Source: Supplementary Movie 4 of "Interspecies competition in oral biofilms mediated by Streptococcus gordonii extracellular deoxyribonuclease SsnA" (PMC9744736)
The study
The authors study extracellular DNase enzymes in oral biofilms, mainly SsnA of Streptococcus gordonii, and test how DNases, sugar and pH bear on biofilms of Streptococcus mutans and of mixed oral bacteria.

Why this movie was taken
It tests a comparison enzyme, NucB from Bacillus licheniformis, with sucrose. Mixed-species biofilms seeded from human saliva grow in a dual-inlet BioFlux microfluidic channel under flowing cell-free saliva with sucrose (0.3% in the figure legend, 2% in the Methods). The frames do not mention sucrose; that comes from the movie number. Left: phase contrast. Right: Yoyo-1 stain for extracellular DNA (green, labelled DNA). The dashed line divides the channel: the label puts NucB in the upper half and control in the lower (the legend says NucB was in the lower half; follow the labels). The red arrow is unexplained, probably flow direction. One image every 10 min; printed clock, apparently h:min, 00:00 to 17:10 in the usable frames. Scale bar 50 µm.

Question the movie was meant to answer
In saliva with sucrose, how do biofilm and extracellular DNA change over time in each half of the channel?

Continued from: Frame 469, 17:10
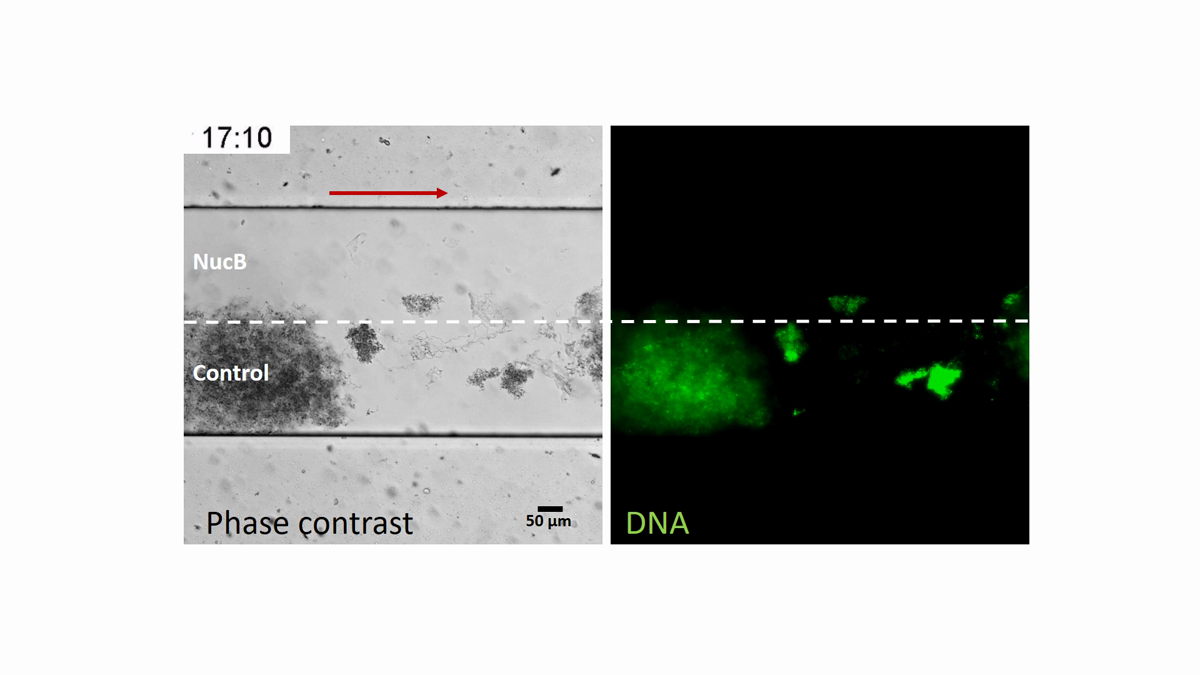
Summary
Salivary bacteria attach to the channel surface, multiply and hold together through matrix. Extracellular DNA is part of that matrix, and sucrose-derived glucans probably contribute but were not stained. By 02:30 three founding groups had begun to grow in the control half, with almost no Yoyo-1 signal. By 04:50 they were microcolonies, and DNA became detectable after biomass. From 06:00 to 09:30 they expanded and brightened, probably as lysis or export outpaced loss to flow. A large DNA-poor tangle appeared within ten minutes at 06:00, so it probably drifted in, and left by 07:50. One colony crept and slipped downstream, breaking its tether at 06:00; around 10:00 it slipped again, but a stretched strand held and later filled into a DNA-rich arm. By 14:10 the largest colony reached the midline, and from 15:10 it sent a thin fringe across. The NucB half gained only border growth: a patch that steadily accumulated DNA, a downstream mat, and a mesh that snagged at 12:50 and folded. The clock sticks at 17:10, but five more images put the end near 18:00.

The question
Partly answered. With sucrose supplied, according to the movie number, biofilm and extracellular DNA both increased strongly in the control half, but in the NucB half they stayed near the border, with roughly 5% of the final summed Yoyo-1 signal. The halves matched at 00:00, but founders were already uneven by 02:30; the difference is clear at 09:30 and persists to the end, although NucB-side border growth accelerates after 14:10. This fits NucB limiting accumulation despite sucrose, and in other work NucB reduced microbial load in saliva-derived plaque biofilm [PMC8757797]. One channel with few founders cannot exclude uneven seeding. In companion Movie 3, whose labels put NucB in the lower half, growth does extend well into the NucB lane, so such a lane is not always bare. The legend's lower placement matches that movie's labels; if it applied here, the conclusion would reverse. This movie has no sucrose-free comparison and pH was not measured.

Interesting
1. DNA does not simply track biomass. At 14:10 the compact colony's mean Yoyo-1 signal is about twice that of the midline clump, although the clump is darker in phase contrast; the true gap may be larger because the compact colony's core is at the top of the display range. Species, lysis rate or diffusing NucB could differ. The mismatch is clear, its cause uncertain. Species-specific FISH with a dead-cell stain, and an enzyme-free channel, would help separate these.

2. Drifting material may reshape the biofilm. The compact colony slipped as the tangle appeared (06:00), and again just after a film appeared beside it (10:00). The timing is clear, but contact was not resolved and two coincidences do not prove cause. The first tether broke and the second held, after DNA had accumulated; DNA-strengthened matrix is one possibility, but glucan and load are unmeasured. Images every few seconds, with and without brief DNase or glucanase treatment, would test it.

3. The largest colony's fringe crosses the border with little DNA, yet by the end it has about as much as equally thin growth at the colony's downstream edge. This argues against strong local DNA removal, perhaps because enzyme is dilute there or the colony deflects the streams. Confidence is moderate in the comparison, because phase density is a rough measure of biomass, and low in its cause. Tracer dye with a total-cell stain, plus inactive NucB, would discriminate.

